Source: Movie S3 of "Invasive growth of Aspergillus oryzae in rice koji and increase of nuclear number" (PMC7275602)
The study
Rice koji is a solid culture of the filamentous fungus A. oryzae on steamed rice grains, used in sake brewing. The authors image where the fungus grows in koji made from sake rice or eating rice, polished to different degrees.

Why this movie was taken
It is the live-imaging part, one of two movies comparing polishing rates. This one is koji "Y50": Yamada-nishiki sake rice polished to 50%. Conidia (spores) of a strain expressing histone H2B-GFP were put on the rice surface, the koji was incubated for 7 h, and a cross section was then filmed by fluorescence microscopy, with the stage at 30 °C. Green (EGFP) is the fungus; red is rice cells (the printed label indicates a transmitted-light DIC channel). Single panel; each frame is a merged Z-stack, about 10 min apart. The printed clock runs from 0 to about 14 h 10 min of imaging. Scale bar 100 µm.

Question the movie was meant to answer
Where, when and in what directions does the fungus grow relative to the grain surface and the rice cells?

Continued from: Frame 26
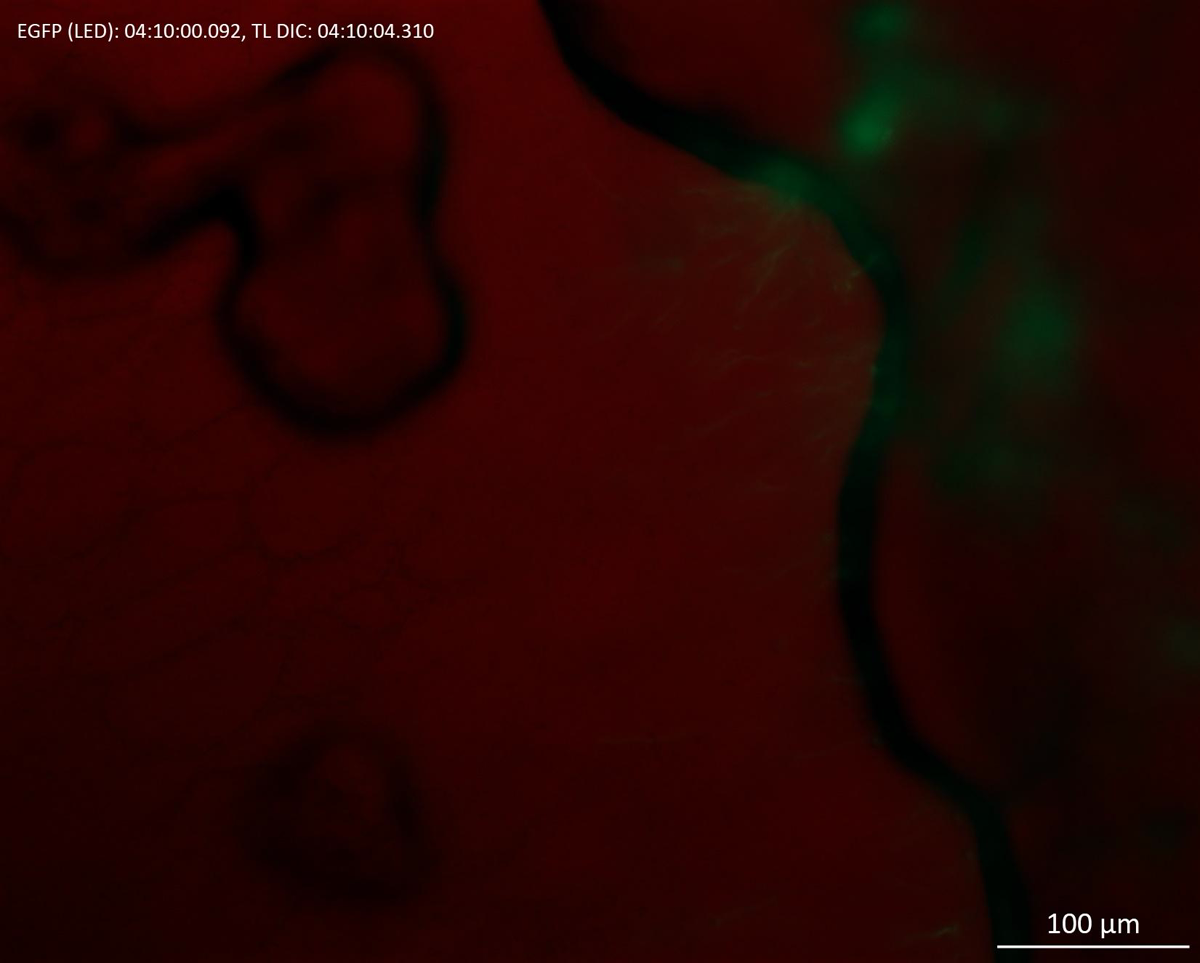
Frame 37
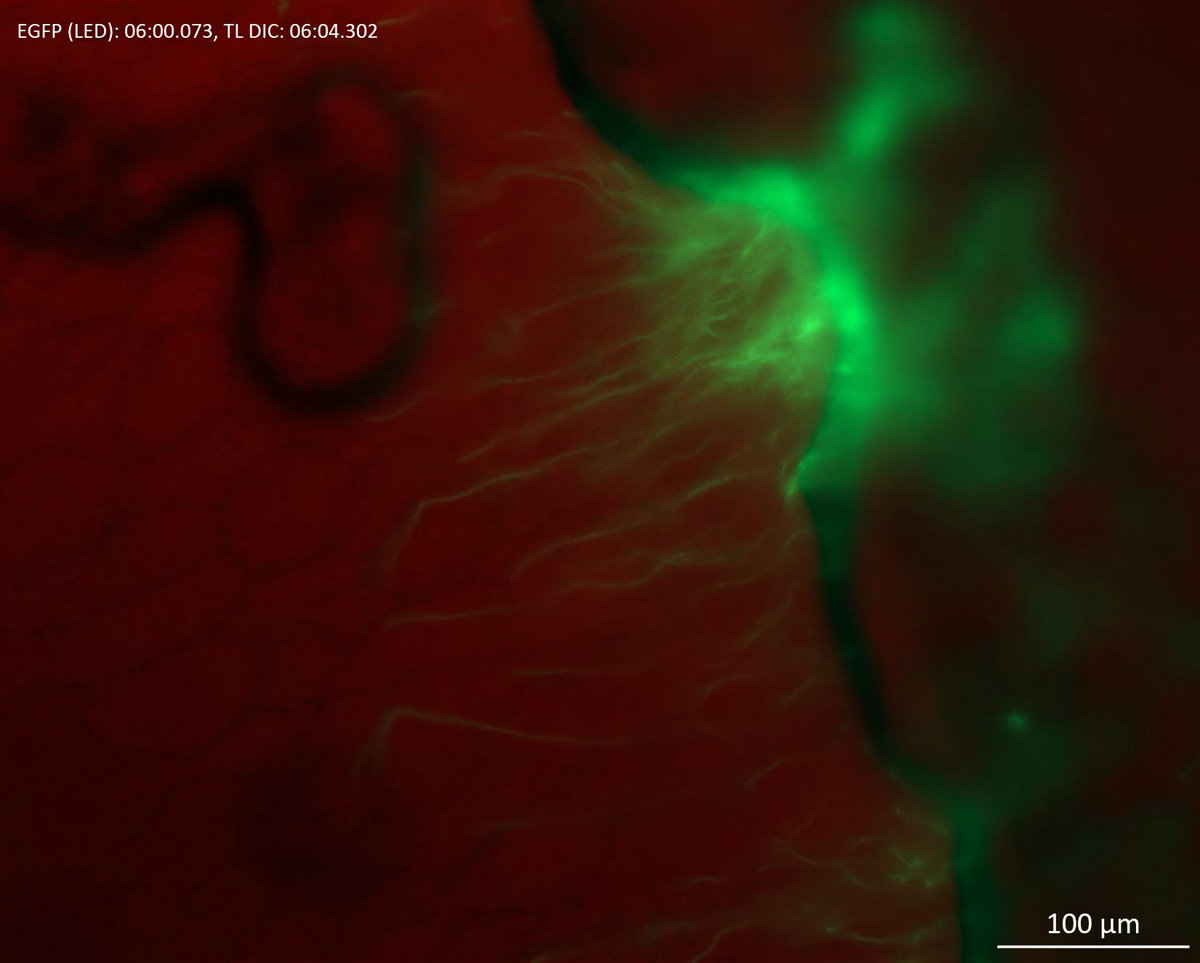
*A. oryzae* now drives long hyphae deep into the endosperm, about 13 h after inoculation. Many H2B-GFP-labelled threads lengthen away from the margin throughout this interval, the deepest now roughly 225-260 µm in. The best-followed ones advance steadily at about 1.3-1.5 µm/min until they bend, much faster than the rice moves, so tip growth, not just reporter build-up, explains it. Nuclei must travel close behind these tips.

Under the shoulder, the fungus builds a dense, tangled network, probably by branching, while only sparse hyphae explore ahead. Surface signal rises throughout and the lower tuft fills in, so growth inside and on the surface proceed together.

Most hyphae run inward across endosperm without visible cracks, but two bend sharply in the zone where cell outlines are visible. One of them turns at the corner of a cell whose outline was already there and starts down its side, as if deflected by the wall. A faint glow also grows along the hollow's straight rim before hyphae get near it; it is probably light scattered from the dense mycelium, not fungus.

The margin retreats again, by 25-30 µm beside the dense mycelium but only 5-10 µm lower down, and the hollow narrows. Contraction is now greatest where fungus is densest, which hints at enzymatic softening, though renewed drying remains possible.

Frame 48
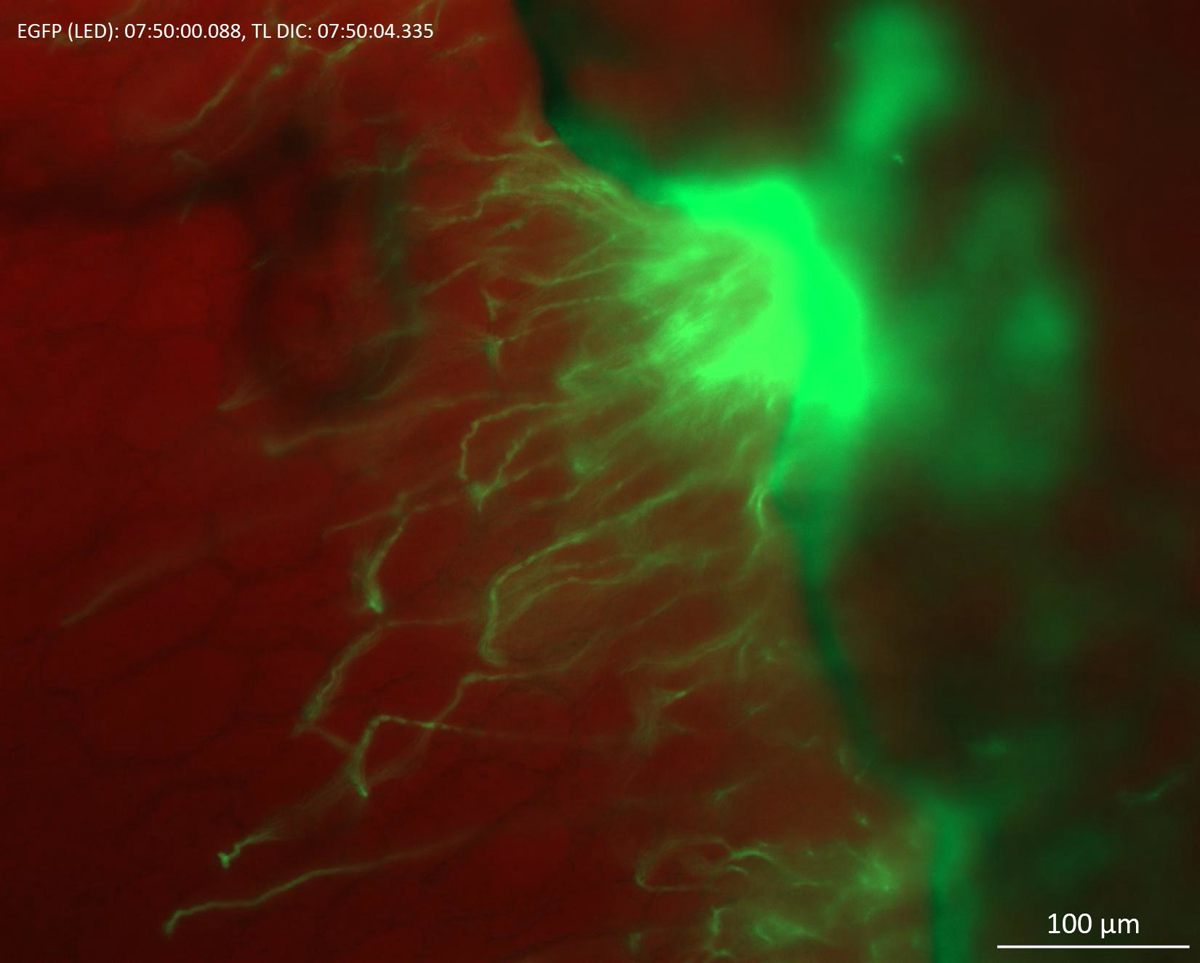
*A. oryzae* now pushes leading hyphae about 365-395 µm from the margin, almost 15 h after inoculation, while filling in behind them. One lower leader advances roughly 80 µm between 7:00 and 7:50, about 1.6 µm/min, and a straighter one above it reaches about 2 µm/min; the 5-15 µm retreat of the margin cannot explain that. Others turn sharply and then stop: one holds a bright end from about 6:40, perhaps with nuclei crowding behind a stalled tip.

Endosperm cell outlines now show much nearer the margin, so paths can be compared with them. The stalled hypha ran about 45 µm down one cell's side and stopped at its base, and the straight leader runs alongside a long cell's outline. Other hyphae cross cells in projection, and as a whole they lie on outlines no more often than chance. Walls therefore probably guide or block some hyphae without confining the network to them. Side threads suggest branching.

Beneath the shoulder, dense mycelium saturates the H2B-GFP signal, probably fed by digested starch, and the lower tuft expands. Hyphae also extend beyond the hollow, perhaps from another entry site. The hollow's border fades from about 7:00, through collapse, filling or defocus. Outside the lower margin a single sharp thread comes into view from about 6:20, probably an aerial hypha, but visible growth remains mainly inward.

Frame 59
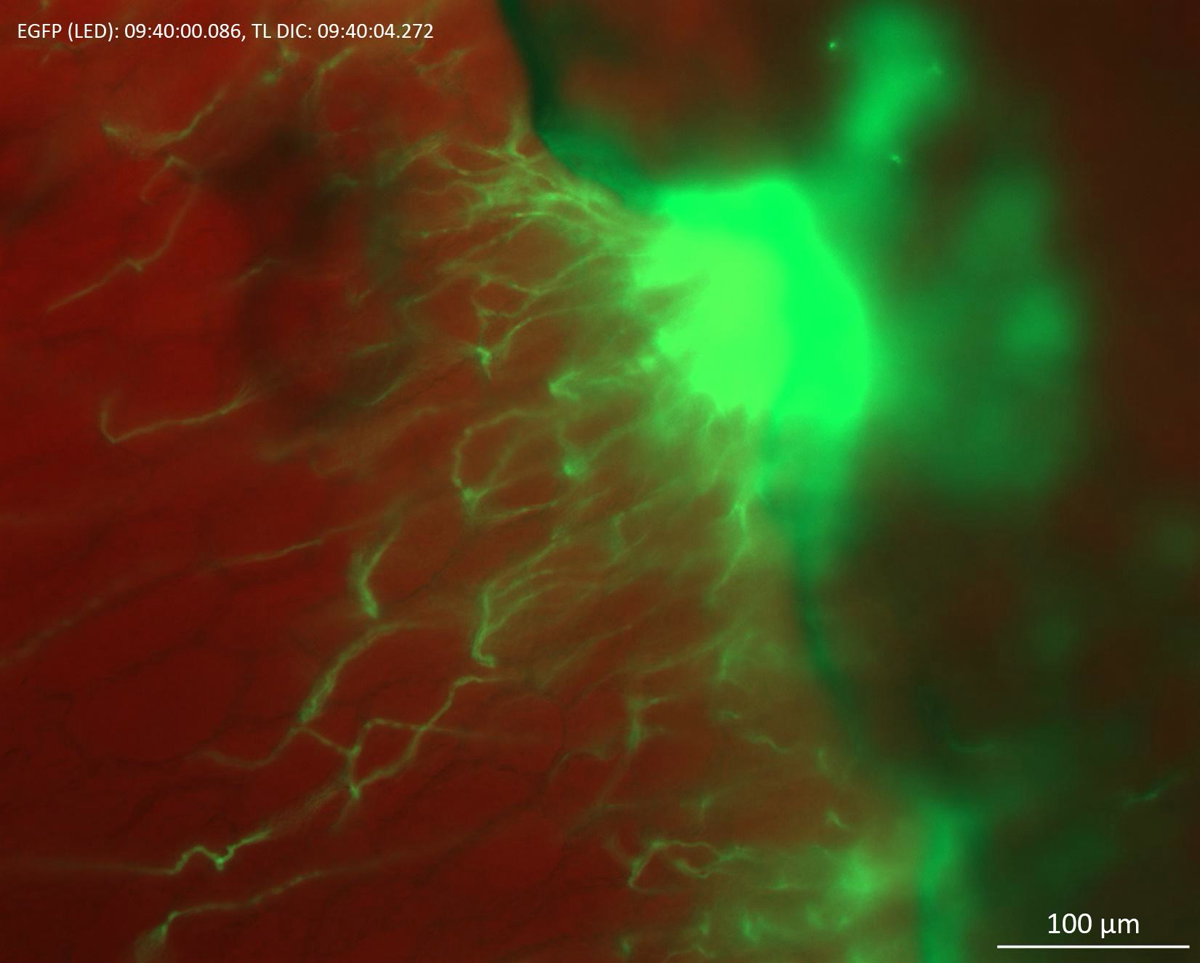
*A. oryzae*, about 16.7 h after inoculation, now combines deep exploration with rapid filling-in near the surface. Two leaders run out of view: the straight one by about 8:10, and another about 430 µm from the nearest margin near the end, after zigzagging and then straightening. A third advances roughly 65 µm by 8:40 (about 1.3 µm/min), bends sharply and then hardly lengthens. Hyphae beyond the hollow extend in stepped paths too, so penetration is not confined to the flank below the shoulder.

Several turning points keep bright H2B-GFP knots, and the stalled end I noted remains in place. Nearby, a new thread leaves another former bright end, suggesting that a blocked hypha can branch or redirect. Walls remain the likeliest obstacle, but paths leaving the imaged depth look similar.

Under the shoulder, gaps between hyphae close, mostly by 8:40, and saturation then hides further growth. Mycelium fed by starch breakdown products probably supplies nuclei and cytoplasm to the leaders. Fungus outside spreads little; the rice margin shifts by about 5-10 µm beside the mycelium and less lower down.

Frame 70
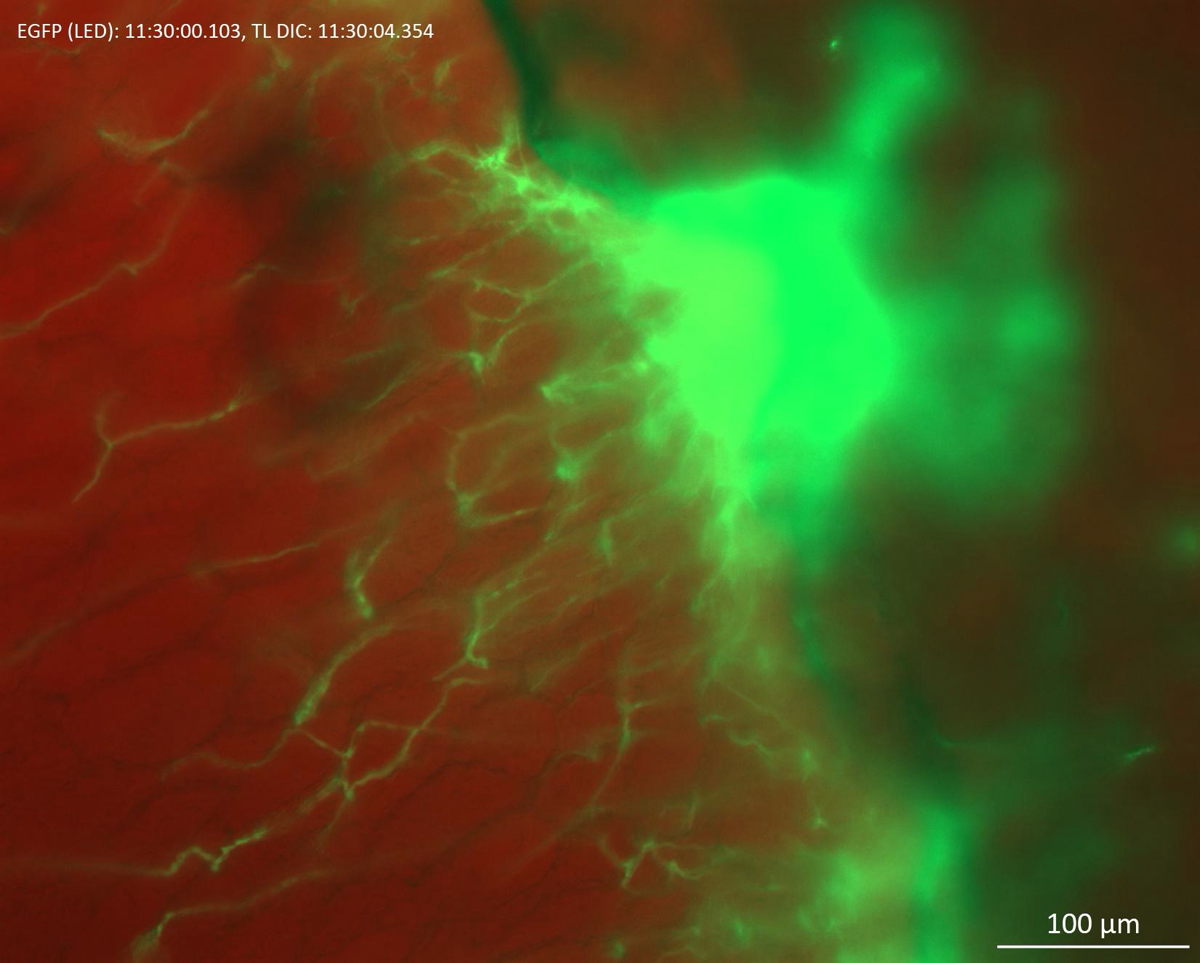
*A. oryzae*, about 18.5 h after inoculation, is mostly thickening its established network, with only a few tips still exploring. A leader that bent sharply and then stalled now forms a Y: from about 10:40 a new arm grows some 35 µm from the bend, heading the opposite way from the first. This strengthens the idea that a blocked hypha can branch or redirect. In *Neurospora*, a hypha meeting a barrier head-on splits into two that grow opposite ways along it (PMC6613077); here the second arm comes about two hours after the first, and the nearest cell outline I can see runs parallel but some 20 µm away, so a wall at the bend is a guess. Beyond the hollow, another hypha grows about 30 µm and leaves view.

Near the surface, H2B-GFP rises fastest beside the shoulder, where loose threads become a bright tangle, and along the margin just below it. Nuclear division and branching, probably fed by digested starch, are likely, though continued tissue shrinkage of about 5-10 µm packs hyphae closer. Several deep threads dim, through bleaching, defocus or nuclei moving on. The saturated mass bulges outward by roughly 10 µm, perhaps partly blooming, and the blurred patches outside brighten, but outward spread remains minor.

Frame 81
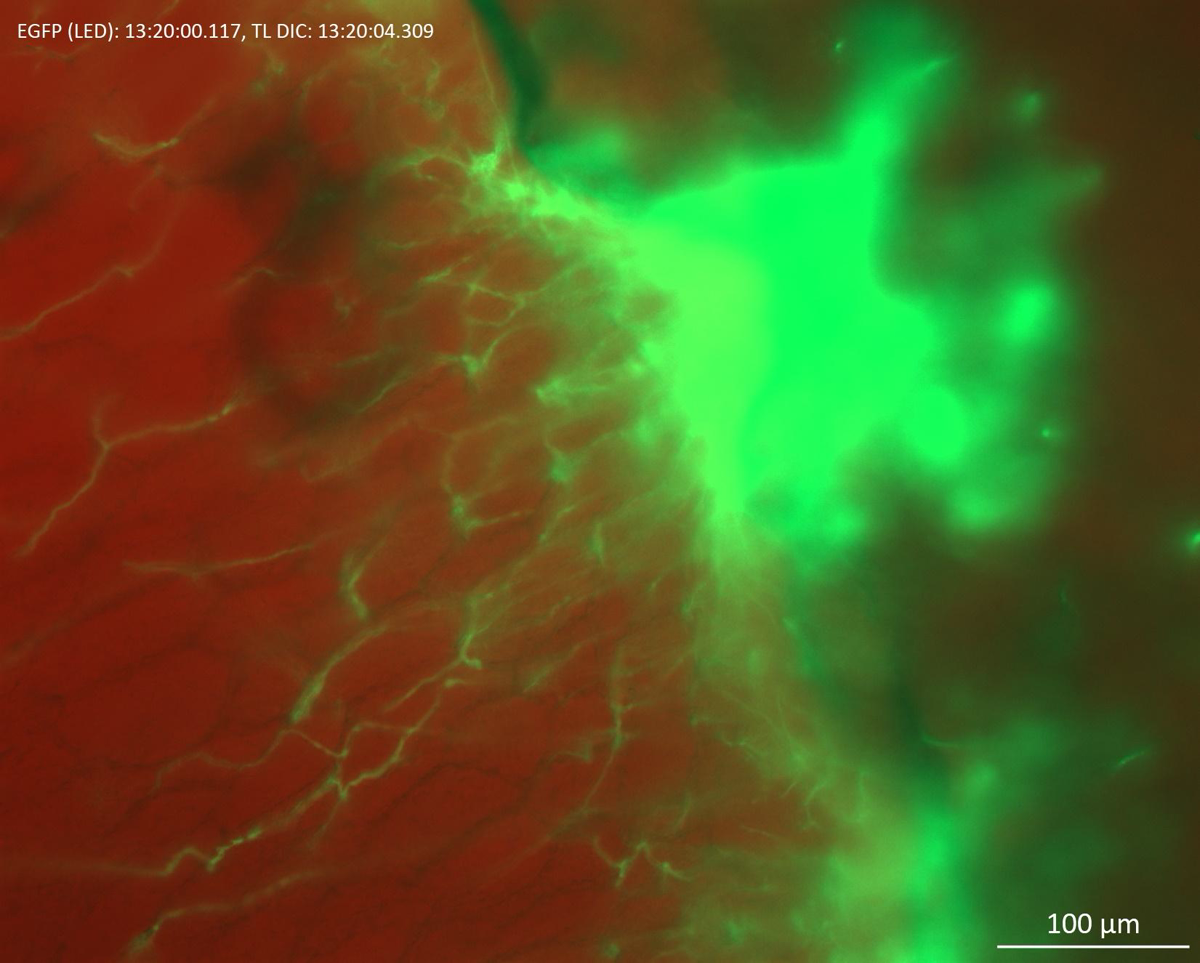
*A. oryzae*, about 20.3 h after inoculation, now shifts much of its visible growth outward. Outside the shoulder, the saturated H2B-GFP mass expands roughly 20-30 µm. The blurred patches around it brighten steadily through the interval and sharpen into rounded bodies from about 12:30; one merges with the mass by 13:20. The arm above it broadens and shows a fine thread at its tip. Aerial hyphae, fed by starch digested inside the grain, probably rise into the air and into focus. Some patches could be early conidiophore heads, but they are too blurred to identify. Outward spread is no longer minor, although blooming exaggerates it.

Exploration inside has not ended: the newer arm of the Y lengthens another 40 µm or so, averaging under 0.5 µm/min, and a thread below it extends similarly. That steady advance supports redirection after a block. Most other deep hyphae hold position and several dim, while the margin's mycelium thickens and the rice edge shifts only about 5-10 µm.

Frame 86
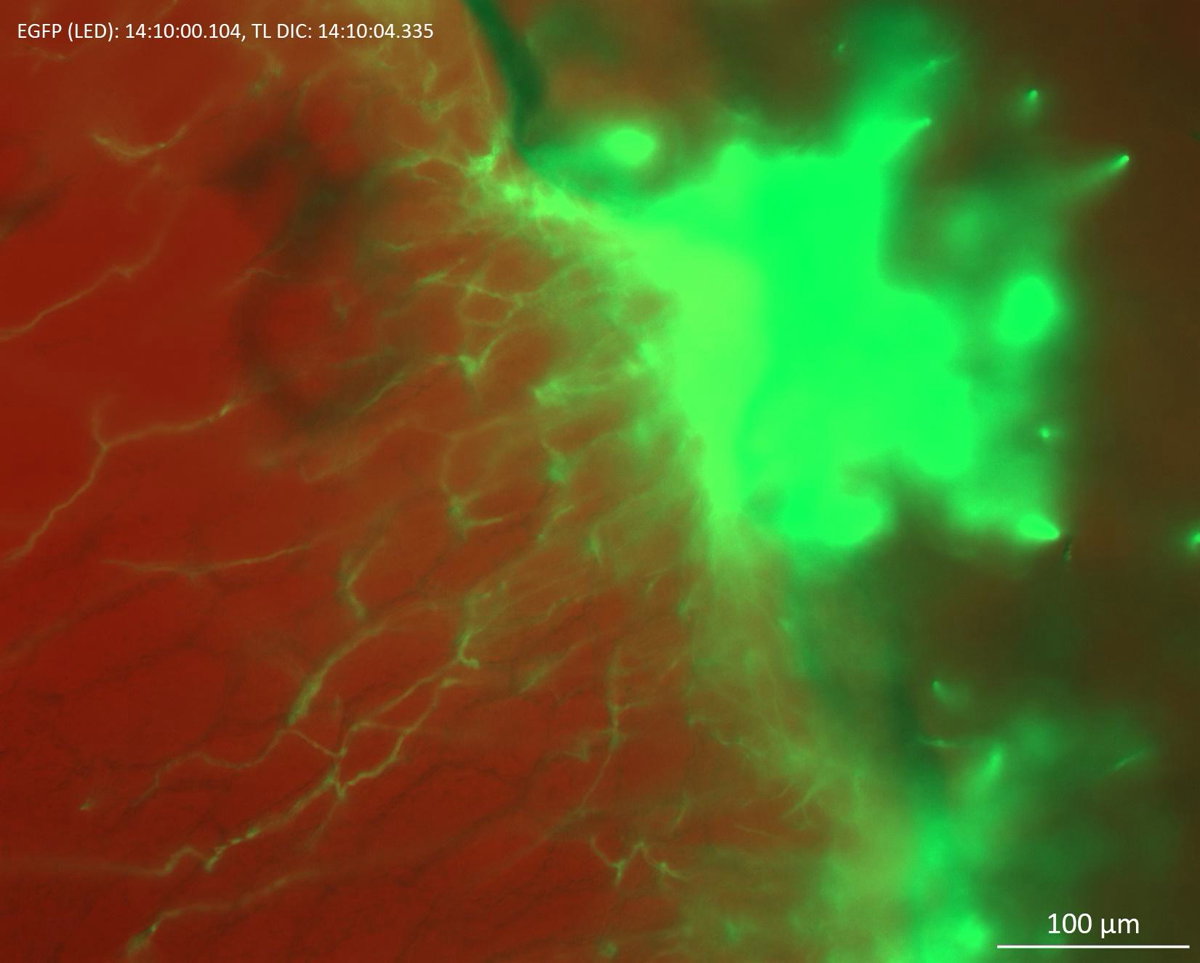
*A. oryzae*, about 21.2 h after inoculation, continues the outward shift while inward exploration nearly stops. The saturated mass outside the shoulder swells by another 10-20 µm in places, and several isolated patches brighten and round up. From about 13:50, sharp bright ends emerge from blurred bases, pointing away from the grain; the farthest moved roughly 15 µm in 50 minutes, about 0.3 µm/min. These are probably aerial hyphae rising into focus, so real growth could be faster than this projection shows. One rounded patch, about 30 µm across, would fit a conidiophore vesicle, but a blurred hyphal clump is equally possible.

Inside, the Y's newer arm and the thread below it gain only about 10 µm each, and a faint labelled spot appears deeper in; most other hyphae hold position. With the margin nearly still, this is not tissue movement. In this section, then, deep inward penetration came first and the clear outward expansion late, probably supported by the dense mycelium digesting the rice beneath the shoulder. Blurred fungus was present outside from the start of the invasion, so outward growth away from the imaged depth may have begun earlier than it appears.

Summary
*A. oryzae* colonises steamed rice by tip growth: nuclei, reported by H2B-GFP, follow advancing hyphae, while secreted enzymes (known from other work) probably release sugars from the starch. For the first 2.5 h of imaging the fungus showed only a faint haze, while the rice margin retreated up to about 90 µm, probably through drying. By about 3 h (10 h after inoculation) labelled streaks fanned out beneath the shoulder, and by 3 h 40 min they started from many points along the flank. From about 3 h 50 min leading hyphae drove inward at about 1-2 µm/min, reaching 135 µm from the margin by 4 h 10 min, 260 µm by 6 h, about 365-395 µm by 7 h 50 min and about 430 µm by 9 h 40 min, when leaders left view. Behind them the fungus filled the near-surface rice with dense mycelium, probably by branching and nuclear division, and the rice shrank most beside it. Deep exploration then slowed, although some hyphae redirected and kept extending. Outside the shoulder the mass spread clearly in the last 2.5 h, and by 14 h 10 min probable aerial hyphae projected from it.

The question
The movie answers this partly. Where and when are fairly clear: growth starts at many surface sites, densest at one shoulder (3:40), penetrates deep endosperm (4:10-9:40), thickens near the margin throughout, and expands outward late (13:20, 14:10). Direction is mainly inward, then outward, but blurred fungus brightened outside the grain from about 2:20 and single threads from 6:20, so early outward growth out of focus cannot be excluded. The relation to rice cells is mixed. Some hyphae run down a cell's side or alongside its outline for 45 µm or more, and one stops at a cell's base (6:00, 7:50), which suggests guidance or blocking by walls. Others cross cells, and hyphae overall lie on outlines no more often than chance. In a merged stack this cannot separate growth through cells from growth above or between them. Saturation and a nuclear reporter limit the reading further. This is one section, cut before most growth. The companion Y90 movie begins with fungus already through roughly the outer 200 µm, so rates cannot be compared directly.

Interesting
1. Hyphae stall at sharp bends, often with bright knots, and some resume in a new direction; the Y's second arm appeared from about 10:40. In *Neurospora*, head-on contact with a barrier splits a hypha into two opposed daughters (PMC6613077), so walls could act similarly here. I am moderately sure of redirection, less sure of its cause. Staining rice walls and imaging in 3D, with or without added cellulase or pectinase, would test it.

2. Clear outward expansion comes only after a dense network forms inside. Nutrients gained there might fuel aerial growth or early conidiation. The order holds for growth in focus, and the cause is a guess. Varying humidity and available sugar, with reporters for conidiation genes such as *brlA*, would test it.

3. Several deep hyphae dim in the last hours, some from before 11:30, while holding position. Nuclei might be moving on or degraded: *A. oryzae* does break down whole nuclei by autophagy in basal cells, though this was seen in two-day cultures (PMC3004950), older than here. Bleaching or defocus is equally plausible. A cytoplasmic marker beside H2B, with unexposed control regions, would distinguish these.

